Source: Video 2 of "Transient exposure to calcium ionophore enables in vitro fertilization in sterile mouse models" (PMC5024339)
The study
The authors expose sperm from wild-type mice and from several infertile knockout mouse lines to the calcium ionophore A23187 for a short time, wash it out, and measure motility and in vitro fertilization.

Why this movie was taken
It shows live cauda epididymal sperm from mice lacking CatSper1, part of a sperm-specific calcium channel, after ionophore treatment; a companion movie shows untreated knockout sperm. By the methods, sperm get 20 µM A23187 for 10 min, are washed twice by centrifugation, then incubated in capacitating medium without ionophore for a further 1 h 20 min; the exact time of filming is not stated. Single panel, greyscale transmitted light, no fluorescent marker, so only cell shape and movement are visible. Sperm are in a 100 µm deep chamber at 37 °C, filmed with a 20x objective. Recordings are stated to last 15 s; there is no printed clock or scale bar, and many frames in the file are repeats.

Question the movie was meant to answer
How do CatSper1 knockout sperm move, if at all, after a brief ionophore exposure, and what is the pattern of any movement?

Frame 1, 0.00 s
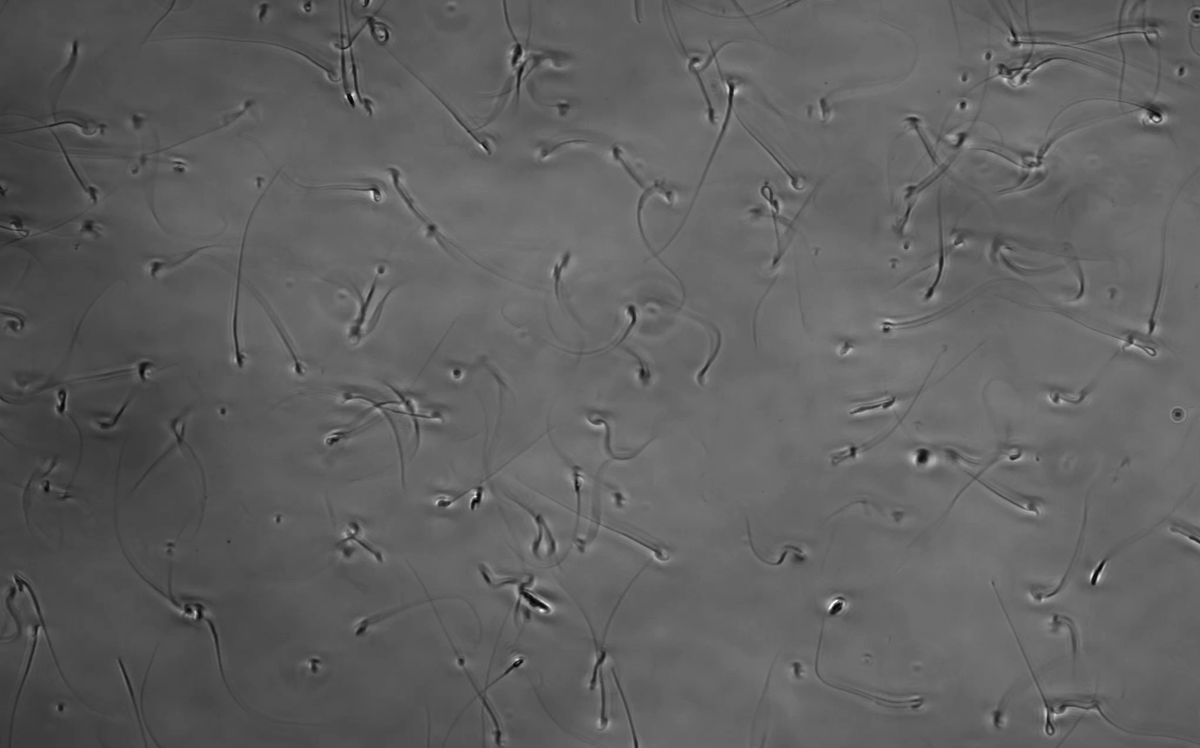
These are mouse sperm, each with a hooked head carrying the DNA, a mitochondria-packed midpiece behind it, and a long flagellum whose dynein motors burn ATP to slide microtubules and bend the tail. Normally, in capacitating medium, bicarbonate raises cAMP and PKA activity to drive the beat, while CatSper in the principal piece admits calcium as the cell alkalinises. That calcium shifts the tail from shallow, fairly symmetric waves to hyperactivation, the deep, asymmetric bending needed to penetrate the egg's coat. Sperm lacking CatSper1 have no functional channel; in other work they move but cannot hyperactivate, and the males are sterile. A23187 carries calcium across the membrane without a channel. High calcium typically stops sperm while the ionophore is present, so the test is whether a brief pulse, then washout, leaves the downstream machinery able to produce vigorous beating.

The cells here are already past that pulse. Many tails lie nearly straight or gently arced, but several sperm near the centre hold S-shaped or sharply hooked bends close to the head, and some flagella appear doubled or smeared, which suggests beating during exposure. Deep bends are compatible with hyperactivation, but a stiff, immotile tail can also be curved, so only later frames can tell.

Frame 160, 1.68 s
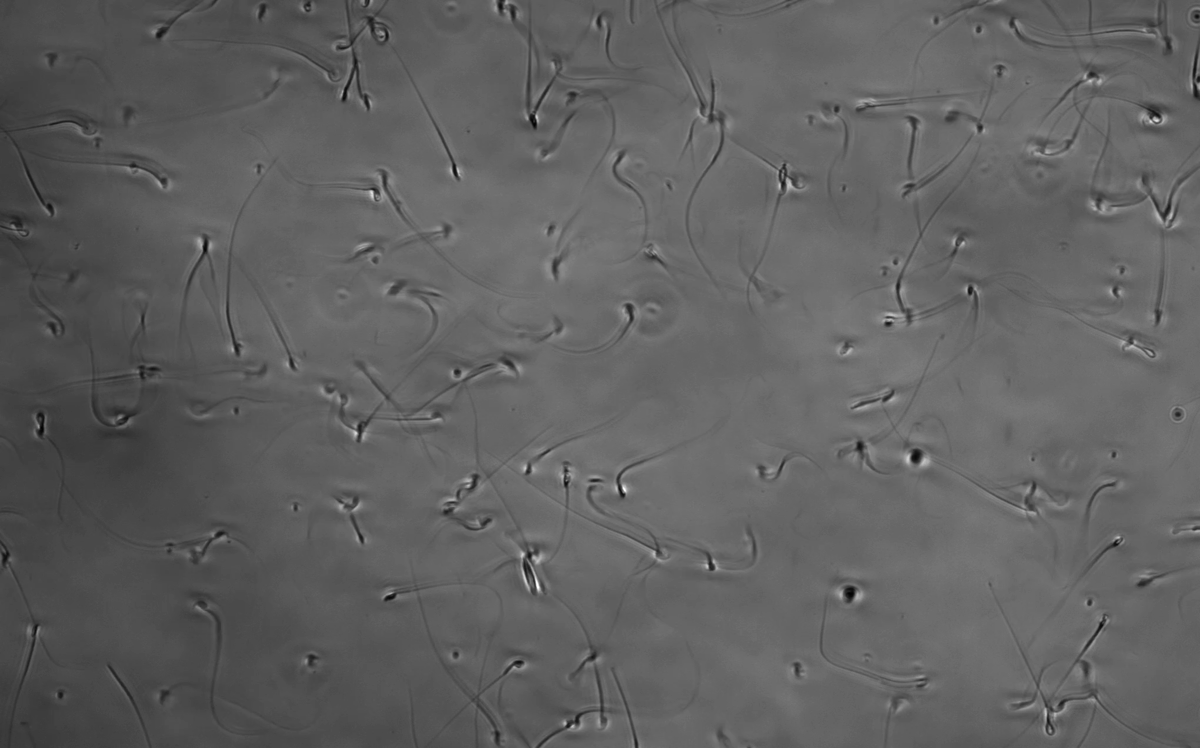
Many of these CatSper1-null sperm are swimming vigorously after the ionophore pulse, so their dynein motors and ATP supply still work. Near the centre, one swimmer, probably the same cell throughout, makes a sharp hook behind its head, nearly straightens, then hooks again as it advances. Other free cells switch between C- and S-shaped tails and change heading. These deep, repeatedly re-formed bends resemble hyperactivation and fit a calcium-triggered change in the axoneme that bypasses the missing channel. Movement alone would not show this, since untreated CatSper-null sperm also swim, and the intervals between frames are too long to follow individual beats.

The population is mixed. Some tails stay straight, and one gently curved tail near the centre barely changes, confirming that a bent shape can belong to a quiescent cell. Such cells may be dead, calcium-arrested or stuck to the glass. Motile sperm have probably pumped out much of the excess calcium since washout, though calcium is not measured here.

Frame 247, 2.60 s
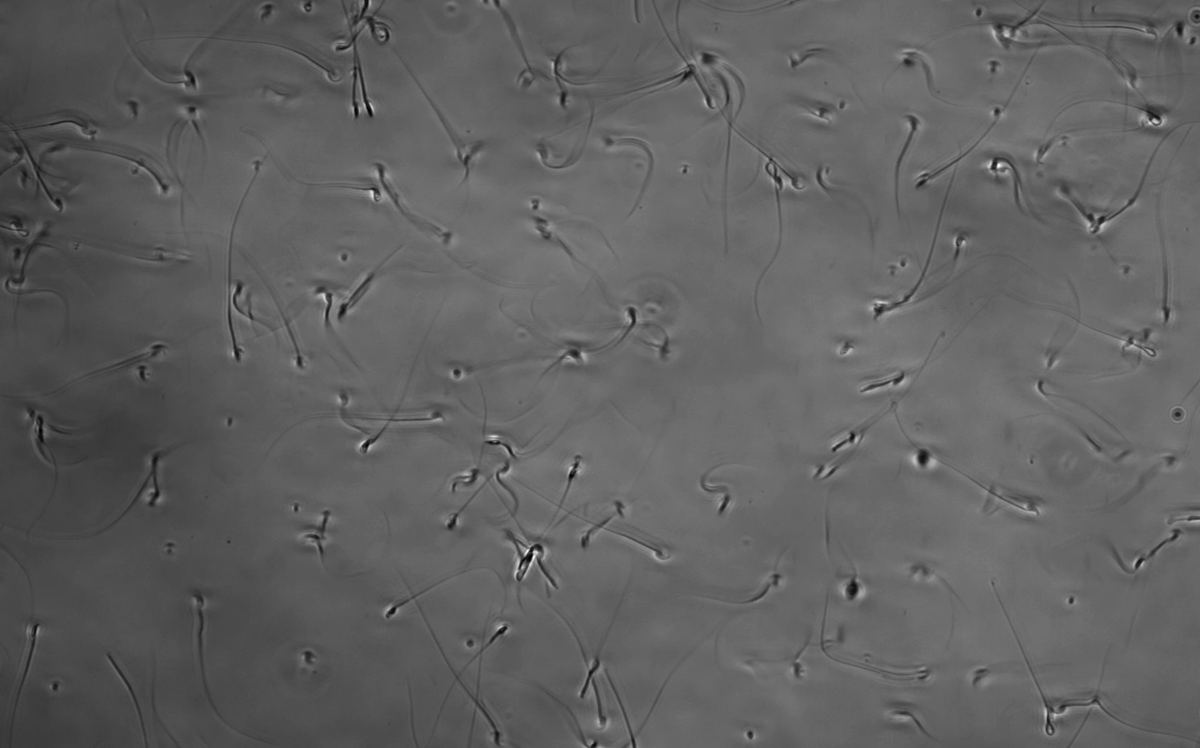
The motile CatSper1-null sperm keep beating vigorously throughout this interval, so the response is sustained rather than a brief twitch. One swimmer left of centre gains only about a third of a tail length in just under a second, slipping back slightly near 2.16 s, while its flagellum goes from widely smeared to nearly straight and back to strongly bent. Another, probably one cell followed above it, swings its head widely from side to side as its tail remakes deep arcs, yet it still covers about half a tail length and crosses the quiescent curved cell. Large bends that yaw the head and waste much of the thrust are typical of hyperactivation. They probably reflect dyneins pulling more strongly on one side of the axoneme, although these views cannot establish beat frequency or a consistent bend direction.

The gently curved cell near the centre stays put even as the swimmer crosses it, so its flagellum is silent and its head or tail may be lightly held. Several straight tails are equally still, so the response remains mixed.

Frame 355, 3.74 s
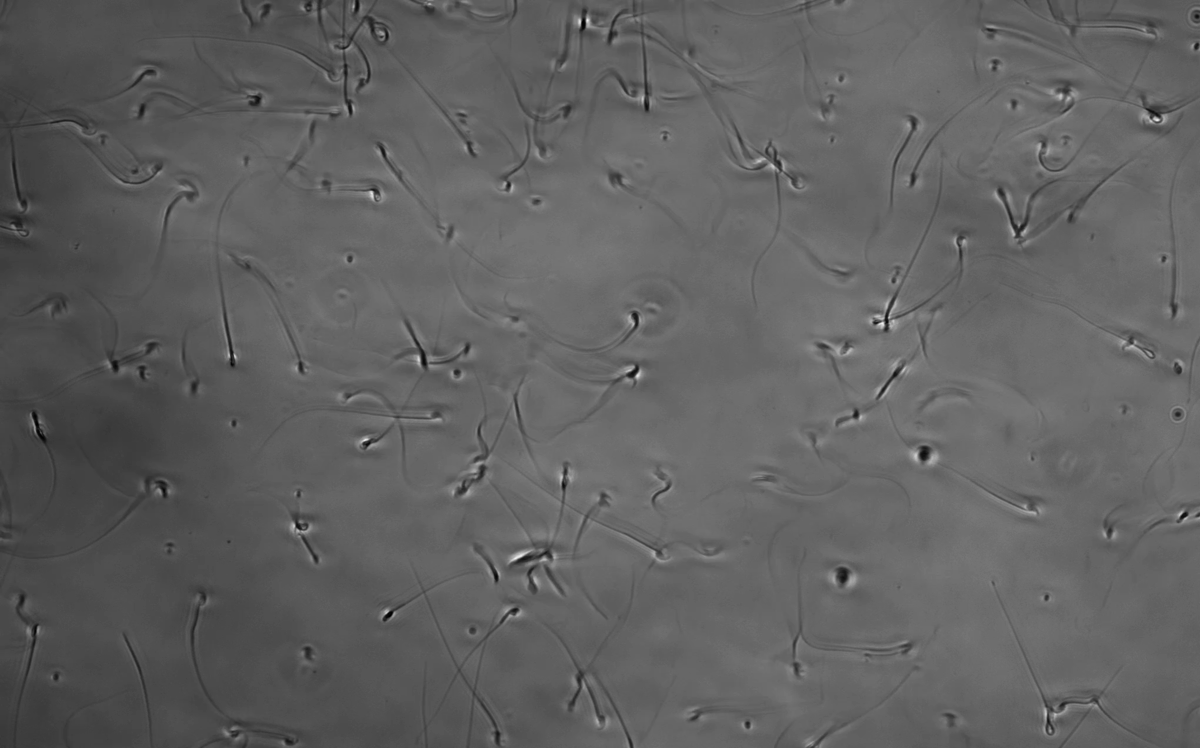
The motile CatSper1-null sperm keep remaking deep bends, and attachment now proves to be separate from arrest. Left of centre, a cell whose head stays almost in place throws its tail into an arch, a near-straight line, a J-shaped hook and then an arch again. Its dyneins are therefore still switching while the glass probably holds the head. Below it, another apparently tethered cell pivots mostly one way, through more than a right angle in just over a second. Such turning fits an asymmetric beat, though contact with the glass could also bias it.

Free cells differ in how they use their bends. The swimmer passing the quiescent curved cell advances roughly a third of a tail length while its tail fans widely, whereas a short-looking sperm nearby, probably the same one throughout, re-forms S and hook shapes as it shifts slowly. This variety is compatible with hyperactivation, but attributing it to the ionophore pulse requires the untreated knockout comparison.

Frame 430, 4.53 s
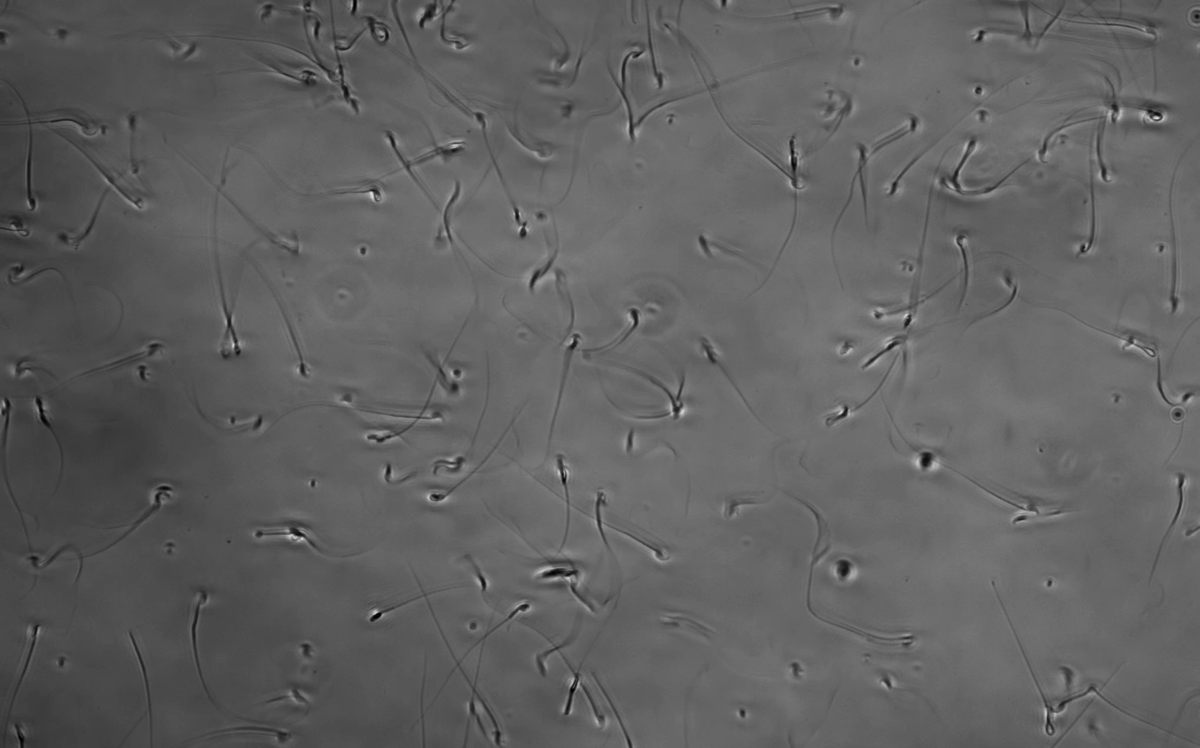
The motile CatSper1-null sperm sustain large bends, and two cells show how differently these can be used. Lower left of centre, probably the pivoting cell noted before, a tethered sperm keeps rotating the same way through more than a right angle in about 0.8 s, without swinging back. Such persistent turning points to a net bias in its beat, as expected if dyneins on one side of the axoneme pull harder, although drag from the glass could contribute.

The swimmer passing the quiescent curved cell instead gains about a third of a tail length, with only a modest change of heading. By the end, its blurred flagellum outlines arcs bowed to both sides, so its bends are wide but not purely one-sided. The nearby short-looking sperm still re-forms S and hook shapes with little progress; its tail probably beats partly out of focus.

The curved cell and several straight ones remain still: the vigorous fraction shows no sign of fading, and these still cells have not revived.

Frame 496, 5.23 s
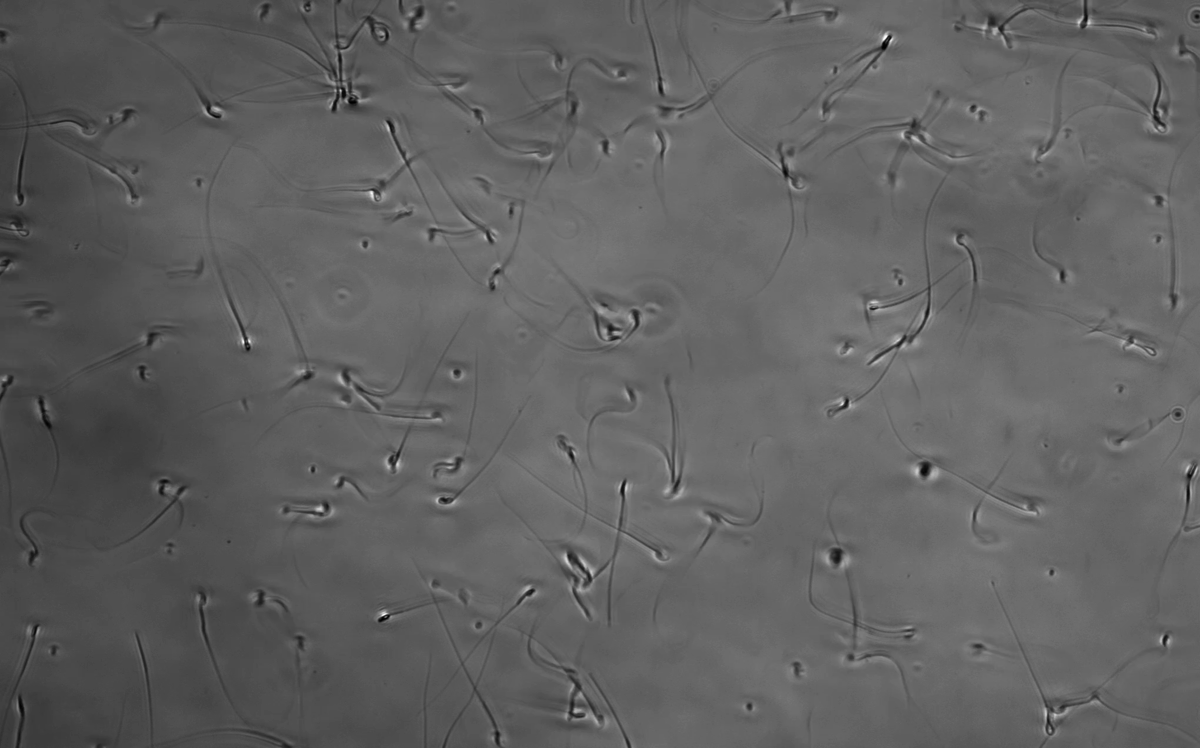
The motile CatSper1-null sperm can redirect themselves and still progress, so their large bends are not confined to spinning in place. Just right of centre, one swimmer barely advances at first while its flagellum fans to one side. It then turns markedly and moves off along the new heading, covering about a quarter of a tail length in the last 0.35 s with a straighter tail. A beat whose asymmetry first grows and then relaxes would do this, though a collision with the sperm crossing it could also have turned it.

The short-looking sperm nearby, probably the same cell, now shows a long S-shaped tail, supporting the idea that its tail had been partly out of focus. Below centre, a tethered cell holds its orientation, then turns by roughly 45° or more, so pivoting can be intermittent.

The curved cell stays quiescent while a vigorous sperm beats against it, so contact does not revive it.

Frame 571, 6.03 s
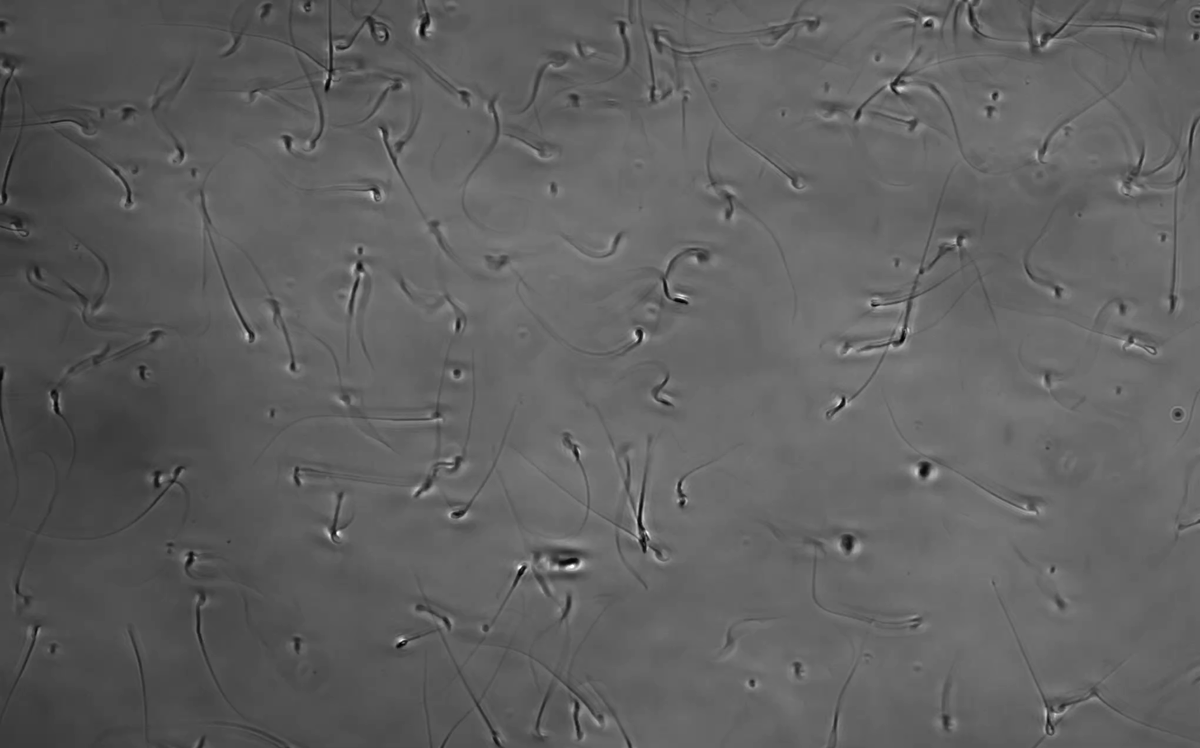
Over this interval, the motile CatSper1-null sperm again put similarly deep bends to two different uses. The tethered sperm just below centre turns the same way through more than a right angle in 0.8 s, with its head area staying nearly fixed. It shows no clear pause or reversal this time, so a lasting bias in its beat is more likely than random jostling. Its tail is largely out of the focal plane, however, so the bias cannot be seen directly and drag from the glass remains possible.

To its right, a free swimmer keeps roughly one heading and gains about a third of a tail length, while its flagellum goes through bowed and nearly straight shapes. Bends this large can evidently still yield net thrust when successive strokes partly cancel each other's turning.

The vigorous sperm entangled with the quiescent curved cell pulls clear by the end in a strong S shape, so their contact was not firm adhesion. The curved cell remains unmoved.

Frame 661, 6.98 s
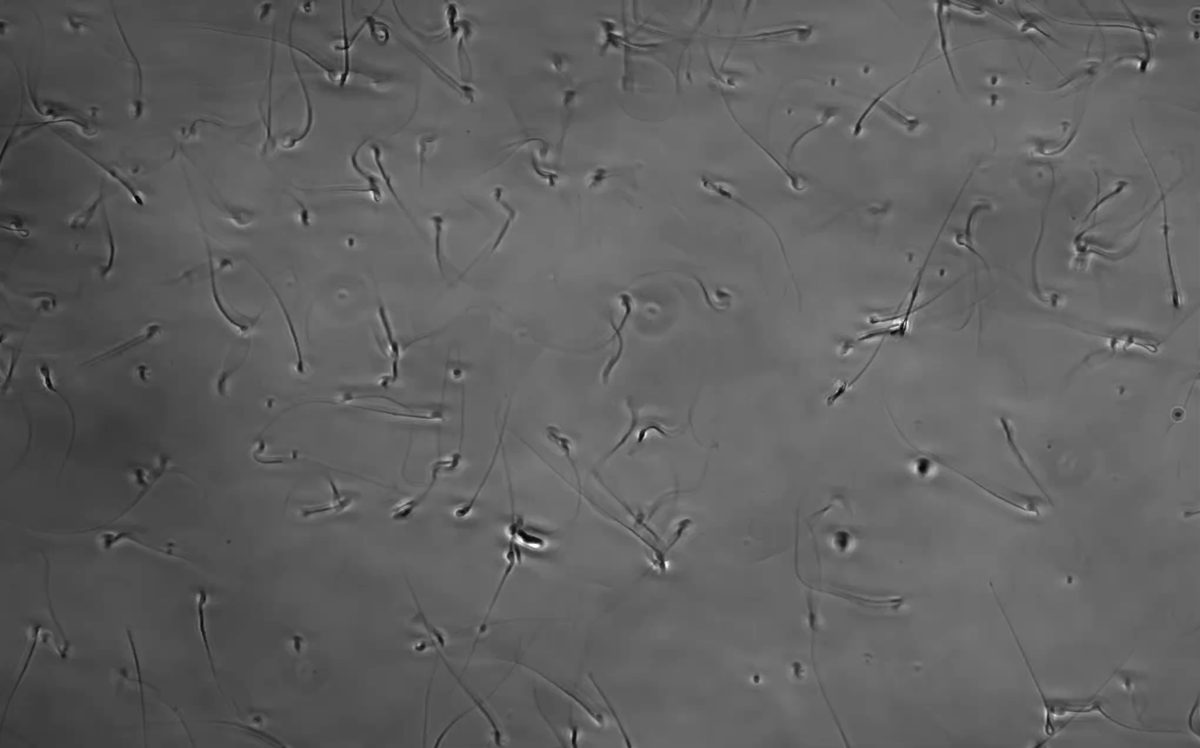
The quiescent curved sperm near the centre now shifts, so stillness here can reflect a silent flagellum without firm attachment. The cell slides about a fifth of its length over the interval, mostly after 6.34 s, as a vigorous swimmer arrives and crosses it, while neighbouring still cells hold position. Its tail keeps a similar arc with no clear beat wave, so it was probably pushed or dragged.

The motile CatSper1-null sperm stay vigorous. Left of centre, the head-anchored cell swings its tail from a J to an arch bowed the opposite way, then back to a J before straightening, so its dyneins can drive large bends in both directions. Just above it, probably one cell swings its head and midpiece steadily one way through roughly 65° in the last half second while gaining little ground, as an asymmetric beat would do.

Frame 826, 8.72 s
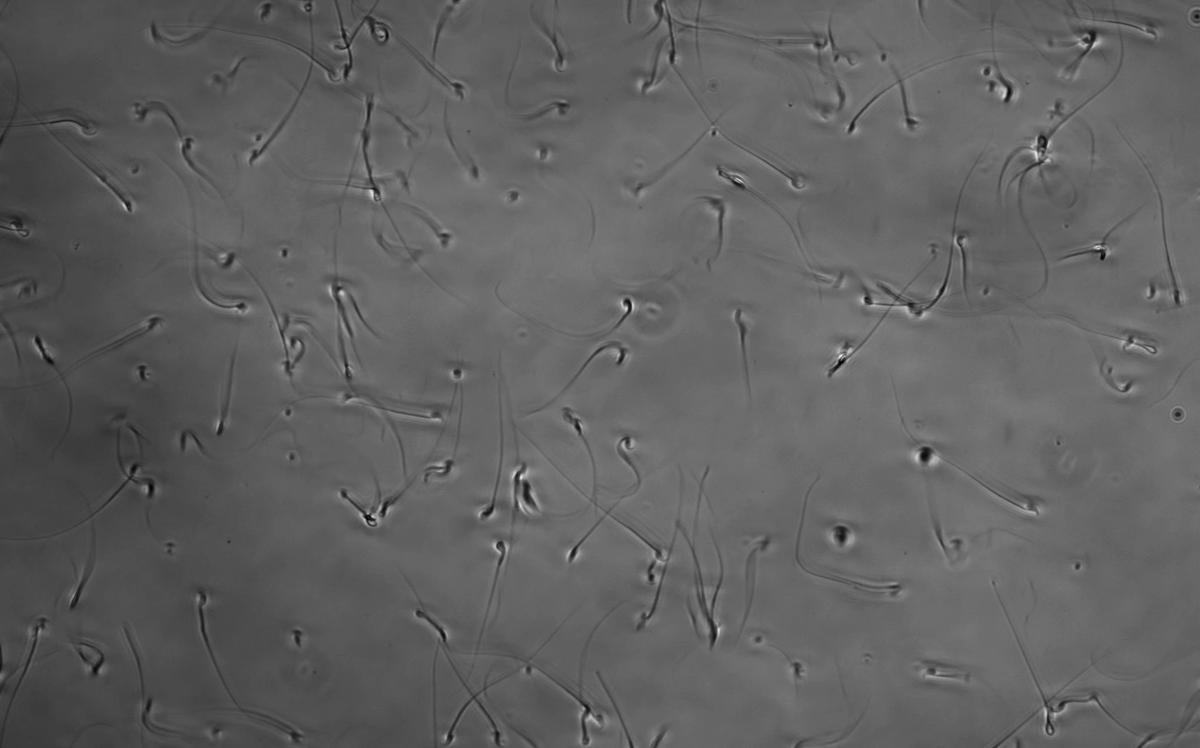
The motile CatSper1-null sperm are still beating vigorously, and one now gives the strongest sign yet of a sustained one-sided beat. The short-looking pivoting sperm lower left of centre turns about a full circle in 1.7 s while staying almost in place, with each position consistent with the same direction of rotation. A complete turn is hard to explain by jostling and fits dyneins pulling harder on one side of the axoneme. It is not proof of hyperactivation: tethered mouse sperm that do not roll over also spin, even in calcium-poor medium [PMC4354980].

Near the centre, two other sperm end in sharp hooks behind the head after gaining little ground over the last 0.6 s, so deep bending again yields little thrust. A swimmer, probably one cell, instead comes down past the curved, long-tailed quiescent sperm and veers off. That cell keeps almost the same arc despite the encounter, so its flagellum is still silent.

Below centre, a nearly straight-tailed sperm slides tail-first by about four-fifths of a tail length. A flagellum normally drives its head forward, so a neighbour tangled with its tail is probably pulling it.

